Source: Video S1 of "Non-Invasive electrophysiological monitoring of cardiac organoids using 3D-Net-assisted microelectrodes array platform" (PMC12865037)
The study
The authors make cardiac organoids from human induced pluripotent stem cells (from reprogrammed BJ fibroblasts), hold them on a planar microelectrode array chip (16E-CFPS) under a silicone mesh, the 3D-Net, and test how they respond to drugs.

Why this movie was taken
It belongs to the vehicle control of the drug tests. Selected organoids were about 2.5-3.0 mm across, collected on day 20 of differentiation; drug tests used the 1.5 mm-high 3D-Net with about 1 ml of medium. Left panel: "Baseline", before treatment. Right panel: "0.1% DMSO", the solvent alone. The view appears to be transmitted light, with no fluorescent marker described. The regular 4 x 4 dark dots are probably the chip's 16 electrodes, but they are not labelled. In the study, electrical recordings were made for 3 min after 17 min of incubation; the timing of this video, its playback speed and scale are not given.

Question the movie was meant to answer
What movement, if any, does the organoid show in each panel, and how do the two panels compare?

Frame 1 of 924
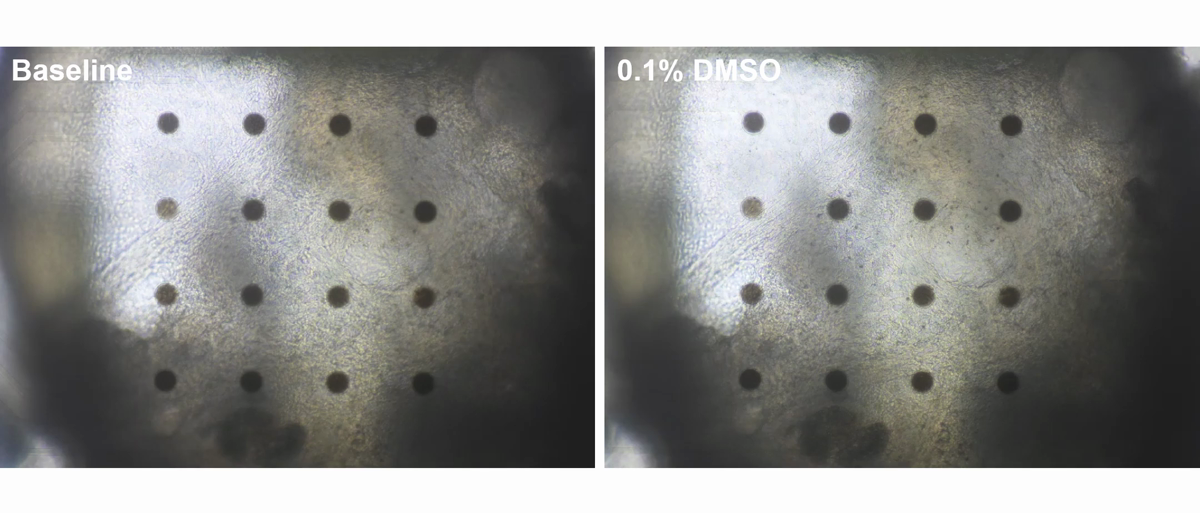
The organoid is a millimetre-scale piece of human heart-like tissue, held down by a silicone mesh so that its underside meets what are probably the chip's 16 electrodes, the regular dark dots. In such iPSC-derived tissue, immature cardiomyocytes typically depolarise on their own. Gap junctions pass the action potential from cell to cell, calcium enters and triggers release from internal stores, and sarcomeres shorten, so one electrical wave becomes a coordinated twitch. Electrodes sense the wave as a field potential, while transmitted light can reveal only the mechanical result.

The tissue is uneven: thin, grainy regions pass light, whereas dense lobes at the margins block it, although the overlying mesh may add some shading. Fine parallel streaks near the left electrodes suggest locally aligned cells or matrix, but without a marker they cannot be identified as muscle. The same lobes and streaks recur in both panels, so this is very probably one organoid before and with DMSO.

The experiment asks whether the solvent alone alters beating; at 0.1% DMSO, little effect would be expected. A single frame cannot show whether the tissue is contracting or resting. The fixed electrodes will provide a reference for telling tissue motion from drift of the whole view.

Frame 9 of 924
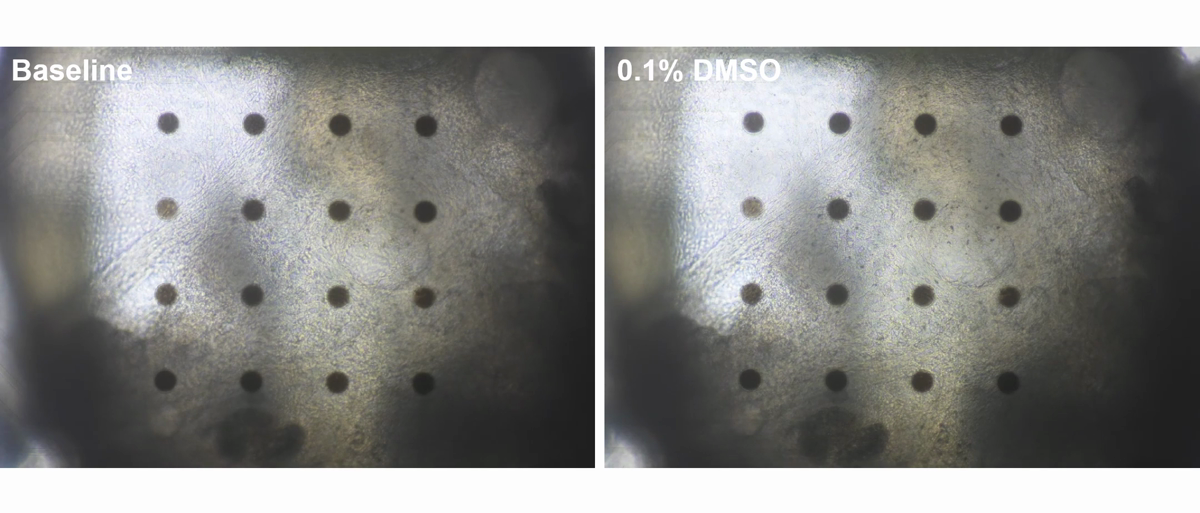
The organoid finishes one twitch and relaxes in both panels. The dense lower-left margin first pulls back, so the clear gap beside it widens to about frame 5; it then spreads into the gap again, and most of the return is over by frame 9. The electrodes hold still while the right-flank tissue swings and comes back with the margin, so this is movement of the tissue and not drift of the whole view.

A free edge drawn towards the tissue and quickly released fits sarcomere shortening followed by relaxation: as calcium is pumped back into stores or out of the cells, cross-bridges detach and the stretched matrix and mesh-held tissue probably recoil. Contraction elsewhere could also pull this margin outward, so the phase is probable rather than proven, and the start of the twitch lies before the first frame.

The DMSO-treated tissue goes through the same withdrawal and return, so the solvent has not abolished mechanical activity. Its similar timing to baseline could reflect how the clips were aligned, and one partial beat cannot give a rate.

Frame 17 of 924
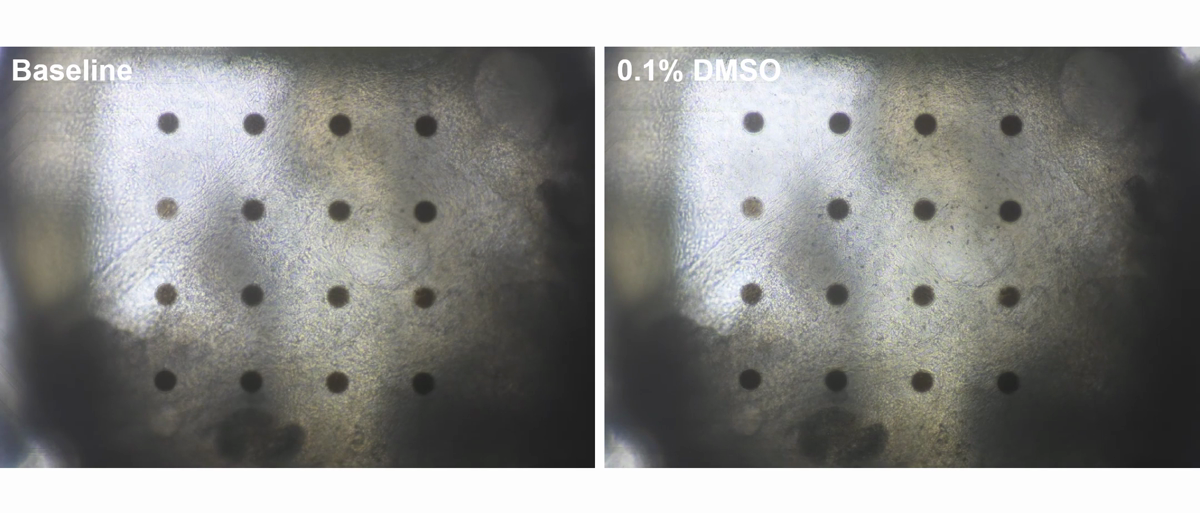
The organoid is now nearly still in both panels, having completed the last small part of its return. The dense lower-left margin stays spread into the clear gap, and the tissue features keep their places relative to the electrodes. The residual change since the last frame is a slow settling that fades out, with no new contraction.

This pause favours the last outward movement being relaxation. The margin was withdrawn only briefly, as expected at the peak of a twitch, whereas relaxed tissue can hold its shape until the next action potential. The fading tail also fits the last cross-bridges detaching and passive recoil running out. If this is rest, cytosolic calcium is probably low, while pacemaker-like cells may be drifting back towards threshold. A sustained contraction remains possible, because the playback speed is unknown and no full cycle has been seen.

The DMSO-treated tissue shows a similar pause, with no obvious solvent effect so far, but neither panel yet gives a beat interval.

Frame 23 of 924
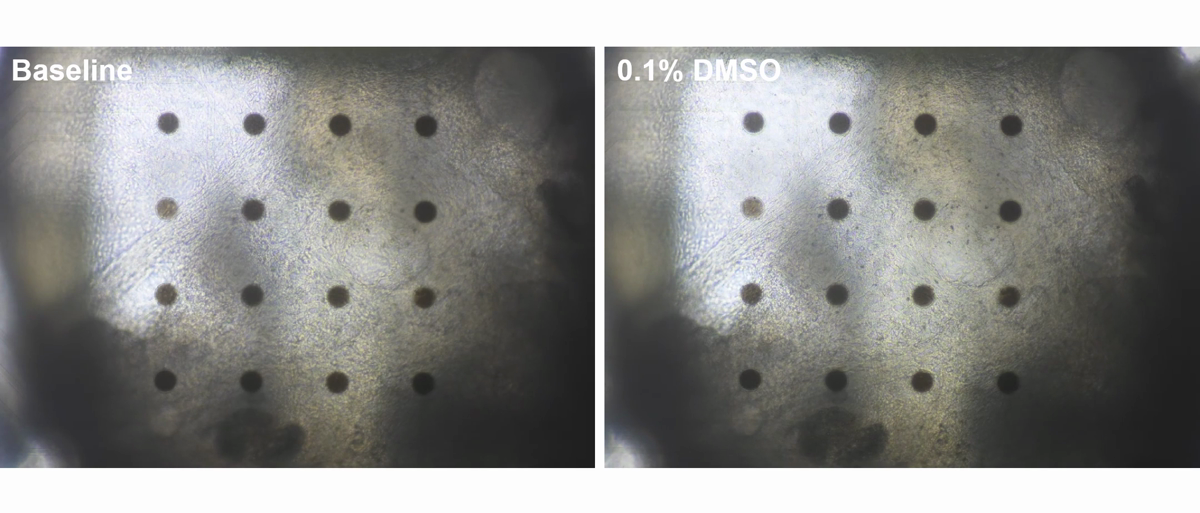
The organoid stays at rest, or at least mechanically quiet, in both panels. The dense lower-left margin, the streaked tissue beside the left electrodes and the oval fold all hold their positions against the electrodes, and the faint changes in grain are no larger than image noise.

The longer the tissue holds this shape, the more likely it is to be diastole, the relaxed interval between beats, rather than a held contraction, though no full cycle has yet been seen to prove it. Stillness does not mean that the cells are electrically idle: in other iPSC-derived cardiomyocytes, inward currents and calcium cycling slowly depolarise the membrane between beats, and too little calcium is free to make the sarcomeres shorten visibly. Transmitted light cannot show whether that is happening here.

The DMSO-treated tissue is equally quiet, so there is still no visible sign that the solvent triggers extra contractions, but this short pause cannot test for a change in rate.

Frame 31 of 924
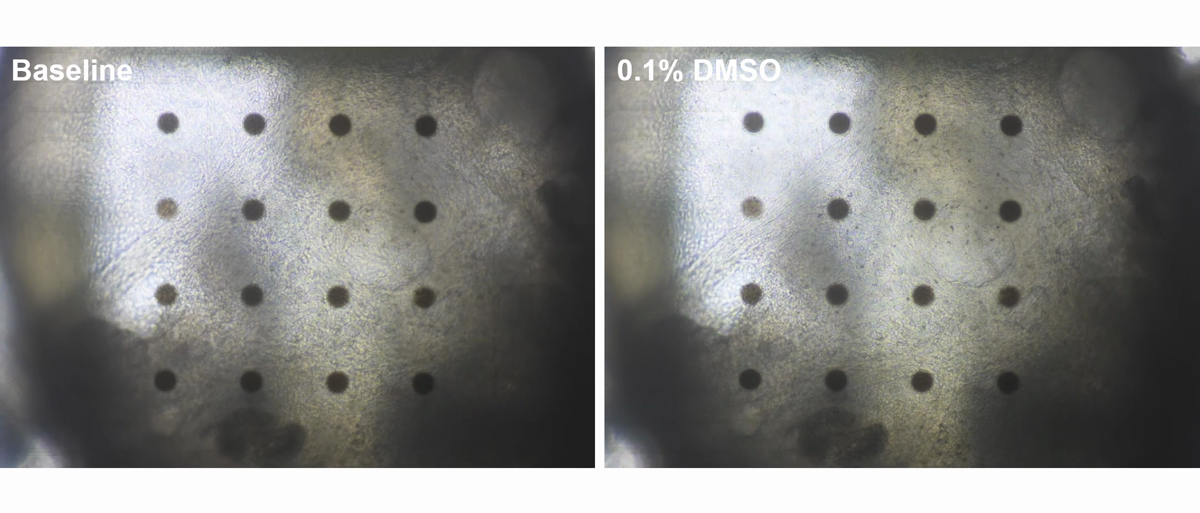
The organoid has begun a new contraction, ending the quiet phase. At baseline the tissue holds its shape until about frame 29 and is already about halfway into its excursion at frame 31: the dense lower-left margin is withdrawing from the clear gap and the right-flank tissue has swung with it, while the electrodes stay put. The DMSO-treated tissue has only just started, roughly two frames behind.

An abrupt start after a long pause fits action potentials spreading through coupled cardiomyocytes, with calcium released quickly enough for many sarcomeres to shorten almost together.

The margin repeats the withdrawal seen in the first frames, again starting from its long-held position. This strengthens the reading of the earlier outward spread as relaxation and of the pause as diastole. The solvent-treated tissue also starts a new movement after its pause. The near-matching onset may reflect clip alignment, and more cycles are needed before comparing rates.

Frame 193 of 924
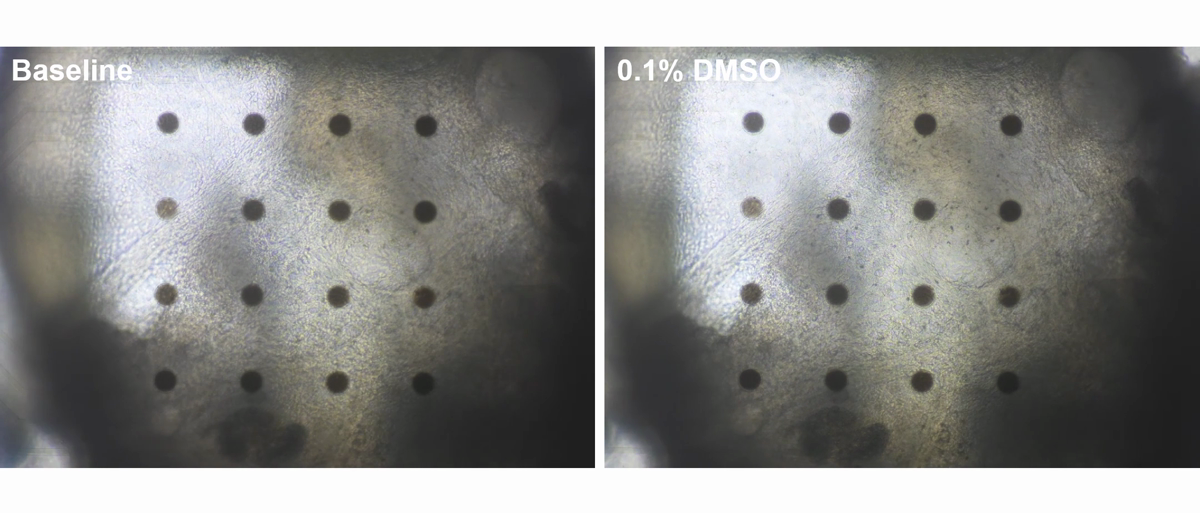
The organoid keeps beating rhythmically in both panels, with five further beats starting in each during this interval. The cycle lasts about 32 frames at baseline and 31 with DMSO. At frame 193 the baseline tissue is at the peak of a contraction, with the dense lower-left margin fully withdrawn from the gap, while the DMSO-treated tissue has passed its peak and is partly relaxed. Having begun this run slightly behind, it is now about 4-5 frames ahead.

Between beats the tissue returns to a common shape. Each contraction is therefore followed by effective relaxation, probably with calcium removed and elastic tissue restoring its length, and neither panel is slipping or settling into sustained contraction. The brief withdrawal and long hold now recur beat after beat, which supports the hold as diastole. The rhythm fits spontaneous pacemaking, although which cells set the pace is not visible.

The solvent-treated tissue shows no loss of movement and may beat slightly faster. That small difference could be ordinary variation or clip timing, and without the playback speed the cycle cannot be converted into beats per minute.

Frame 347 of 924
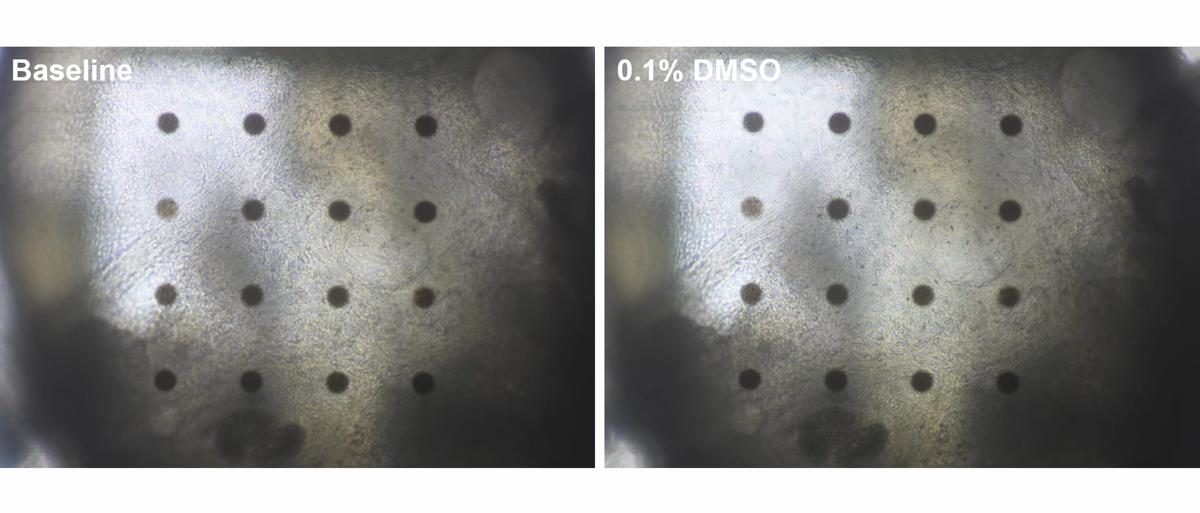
The organoid keeps the same beating pattern, with no lasting change in tissue arrangement in either panel. At frame 347 the baseline tissue is at the end of diastole, about to contract. Its dense lower-left margin lies farther into the clear gap than in the last frame, which caught a contraction peak, so the difference is beat phase and not slow spreading. The DMSO-treated tissue is finishing the relaxation of a beat that began about ten frames ahead of the next baseline beat.

The cycle stays near 31 frames at baseline and 30 with DMSO. Steady cycles suggest steady pacemaking and calcium handling: each beat seems to release and clear calcium fully enough that no residual shortening accumulates. The margin moves by roughly 15% of the spacing between electrodes, but the streaked tissue by only about 2%. Immature sarcomeres, stiff matrix or restraint by the mesh could limit the motion, and this view cannot separate them.

The DMSO-treated tissue also returns to its resting form, with no visible arrest, sustained contraction or detachment. That fits a benign vehicle, although the growing lead leaves room for a slightly faster pace.

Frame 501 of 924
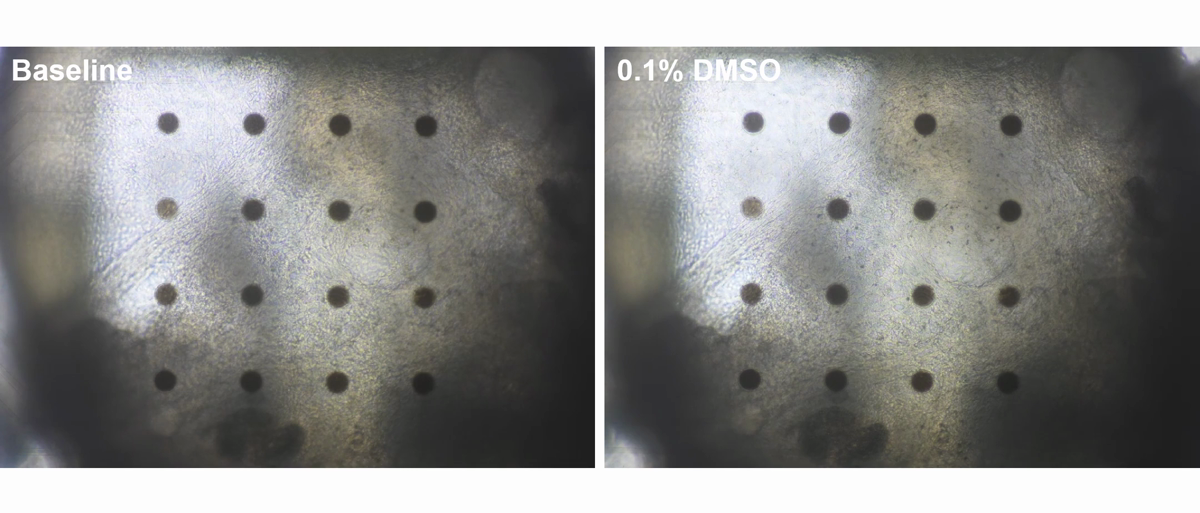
The organoid is still beating steadily in both panels, past the midpoint of the clip, with no lasting change in its structure. At frame 501 the DMSO-treated tissue is well into relaxation, with the dense lower-left margin spreading back into the gap, while the baseline tissue is at rest just before its next beat. The streaked tissue keeps its alignment, so the contractions are not visibly tearing or remodelling it.

Each beat is brief in both panels: the tissue spends about 8 frames beyond half of its excursion and most of the remaining 31 or so near rest. The margin therefore dwells at one end only, as expected for short twitches separated by long diastole. Nothing suggests prolonged shortening with the solvent, as might follow if calcium removal were slowed.

The DMSO beats now lead the matching baseline beats by about 12 frames. Pacemaking, contraction and relaxation are maintained in the solvent, with a slightly shorter cycle that may be ordinary variation.

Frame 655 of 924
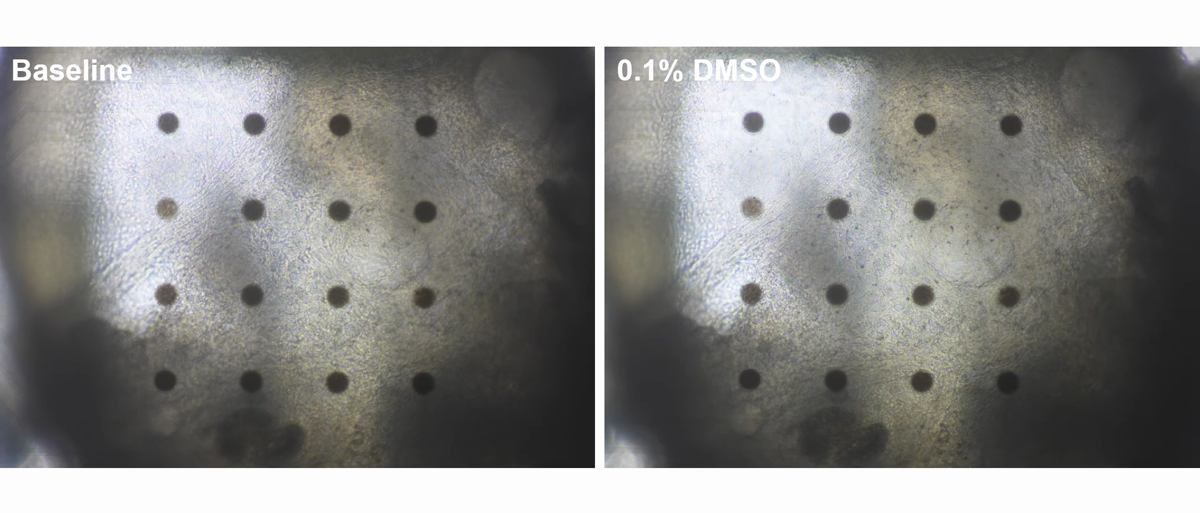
The organoid has kept its mechanical state across five more beats in each panel, with no lasting change. At frame 655 the baseline tissue is in diastole, while the DMSO-treated tissue is relaxing from a beat that began about 16 frames before the matching baseline beat. With DMSO, the dense lower-left margin still withdraws by about an eighth of the electrode spacing in each beat, as it did early in the clip, and then returns. The streaked tissue keeps its alignment.

This stability argues against progressive calcium overload, which would be expected to leave the tissue increasingly shortened, and against a visible loss of contact with the chip. The resting tissue stays within a fraction of a percent of the electrode spacing, so no swelling or shrinkage develops during the DMSO clip. That fits a solvent that crosses cell membranes readily and so causes little lasting osmotic stress at 0.1%, although a thick, mesh-held organoid seen in one plane could hide small volume changes. Motion amplitude is steady in both panels, but motion is not force.

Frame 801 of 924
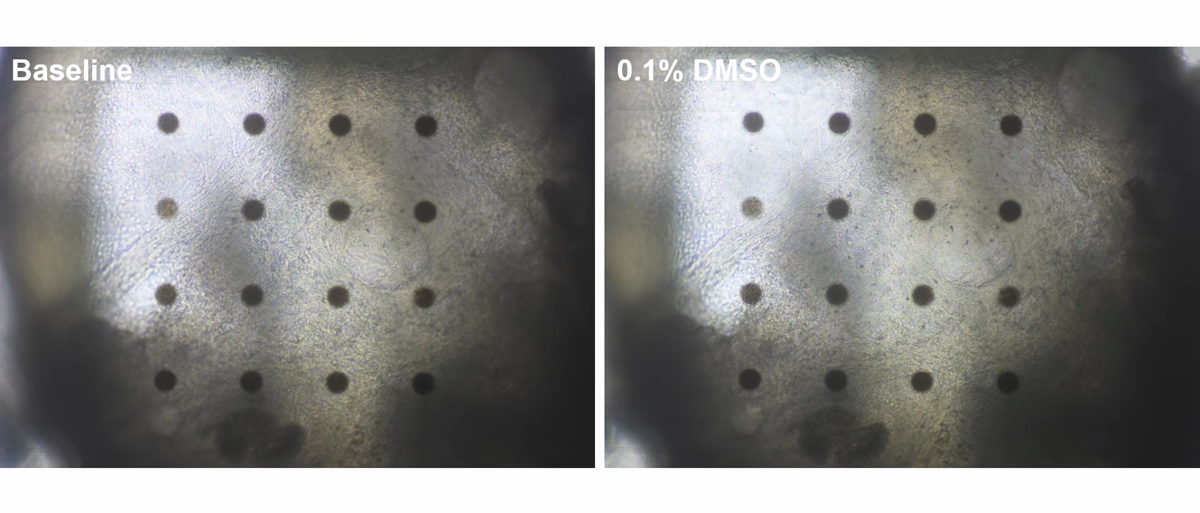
The organoid is still beating in both panels, and its resting structure has not visibly changed. At frame 801 the two clips are in opposite parts of the cycle: the baseline tissue has just relaxed, while the DMSO-treated tissue is about halfway into a new contraction, its dense lower-left margin withdrawing from the gap. The matching baseline beat has yet to begin, so the DMSO lead has grown to roughly two-thirds of a cycle.

This persistence suggests that, over the period shown, pacemaker activity, calcium cycling and energy supply are sufficient to sustain each beat. In other cardiac preparations, failing calcium removal or energy supply tends to leave residual shortening or weaken the beat, and neither is seen here: the excursion and the resting position are both maintained.

The steadily growing lead means that the DMSO clip runs at a slightly shorter beat interval. That remains compatible with a benign vehicle, since pace can drift without any drug. Changes in action potential duration or conduction would need the electrodes to detect.

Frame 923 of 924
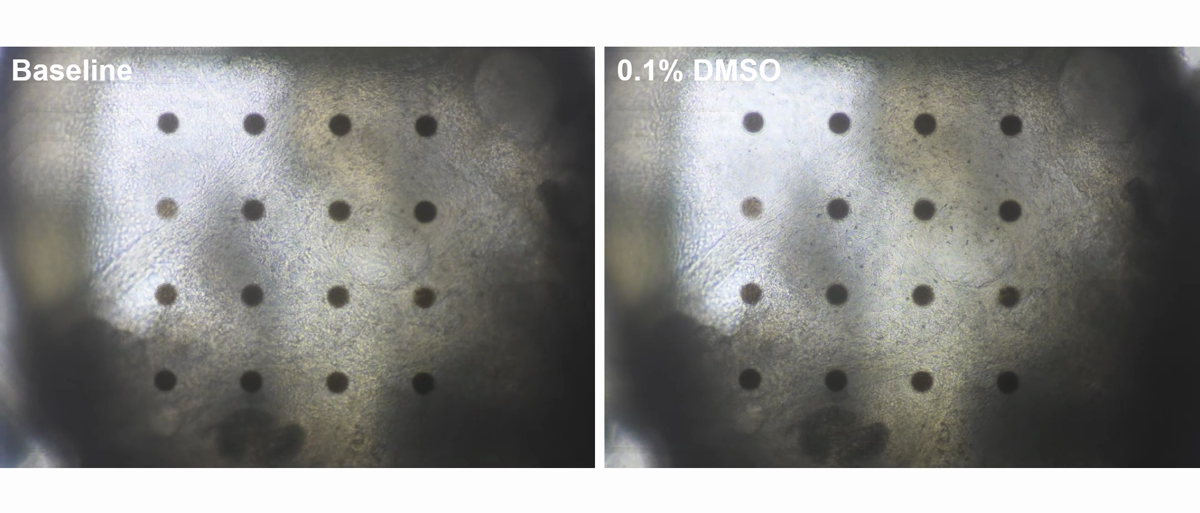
The organoid ends the clip still beating at undiminished amplitude. At baseline the tissue has almost completed a relaxation, and the paired dark lobes below the electrodes look as they do at other times of rest. With DMSO the tissue is contracting again: the dense lower-left margin is withdrawing from the gap as in earlier beats. The streaked tissue keeps its alignment in both panels.

Coupled cardiomyocytes are probably still turning each calcium rise into a brief contraction and then relaxing, while matrix and mesh restraint may limit how far the tissue moves. The resting position has not shifted, so no shortening has built up.

The DMSO clip remains about 22 frames ahead of matching baseline beats, which fits a cycle about 3% shorter. The vehicle therefore causes no arrest, sustained shortening, weakening of motion or detachment, as expected for 0.1% DMSO. Whether the small difference in pace comes from the solvent cannot be told from one pair of clips, and conduction and repolarisation are questions for the field potentials.

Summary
The organoid acts as a coupled contractile tissue. Probably, spontaneous action potentials spread through gap junctions, calcium release shortens the sarcomeres, and calcium removal lets matrix and mesh-held tissue recoil. In related iPSC-derived cardiomyocytes, automaticity depends on calcium release from internal stores interacting with membrane currents (PMC5808345). Each panel shows 30 contraction peaks, and DMSO begins one more at the end. In each beat the dense lower-left margin withdraws from the clear gap and returns. The tissue spends about 8 frames beyond half of its excursion and most of the cycle at rest, in both panels. The early outward spread was therefore relaxation, the long hold diastole, and the movement near frame 31 a new contraction. Mean intervals are about 31.6 frames at baseline and 30.7 with DMSO. Beat amplitude holds and the resting position stays fixed against the electrodes, which argues against accumulating contracture.

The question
The movie answers it well for motion. Both panels show regular, brief, reversible contractions with nearly the same pattern and duration. The margin moves by about 15% of the electrode spacing at baseline and 13% with DMSO, and right-flank tissue by about 4% and 5%; small differences in view or focus could explain these gaps. The DMSO cycle is about 3% shorter. In the study's companion clips the same kind of motion reading shows the interval falling from about 37 to 16 frames with 0.3 µM ISO, and only six widely and irregularly spaced beats with 1 µM E-4031, so the vehicle difference is small. The solvent causes no arrest, sustained contraction, weakening of motion or detachment. Beats per minute and force cannot be given, because playback speed is unknown and motion is not force. Incubation time and electrical effects are not shown.

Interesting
First, the panels lose step steadily. The DMSO beat starts about 2 frames late near frame 31, but is about 5 frames ahead by 193 and 22 ahead by the end. I am confident of this drift in the file, but not of its cause: solvent, medium change, temperature, ordinary drift or unequal clip timing could each give 3%. Repeated untreated time controls with known frame rates would test it.

Second, intervals scatter by only about 1.4 frames in each panel, and long ones tend to be followed by short ones, as timing error would produce; the clips contain repeated frames. Such tissue does show beat rate variability in electrode recordings (PMC6773847), but this video is too coarse to measure it. Simultaneous field potentials would.

Third, motion is uneven and ordered. The margin, right flank and tissue below the electrodes move together. The tissue near the central electrodes first shifts one way and then briefly the other, and the streaked tissue moves only about 2% of the electrode spacing and peaks roughly 2 frames later. The sequence recurs in both panels. The streaked tissue may be pulled passively by stronger neighbours, activated later, poor in muscle, or pinned by the mesh. I am fairly sure of the pattern, not its cause. Calcium imaging with motion maps, with and without the mesh, and later staining for cardiac troponin T and collagen would help.

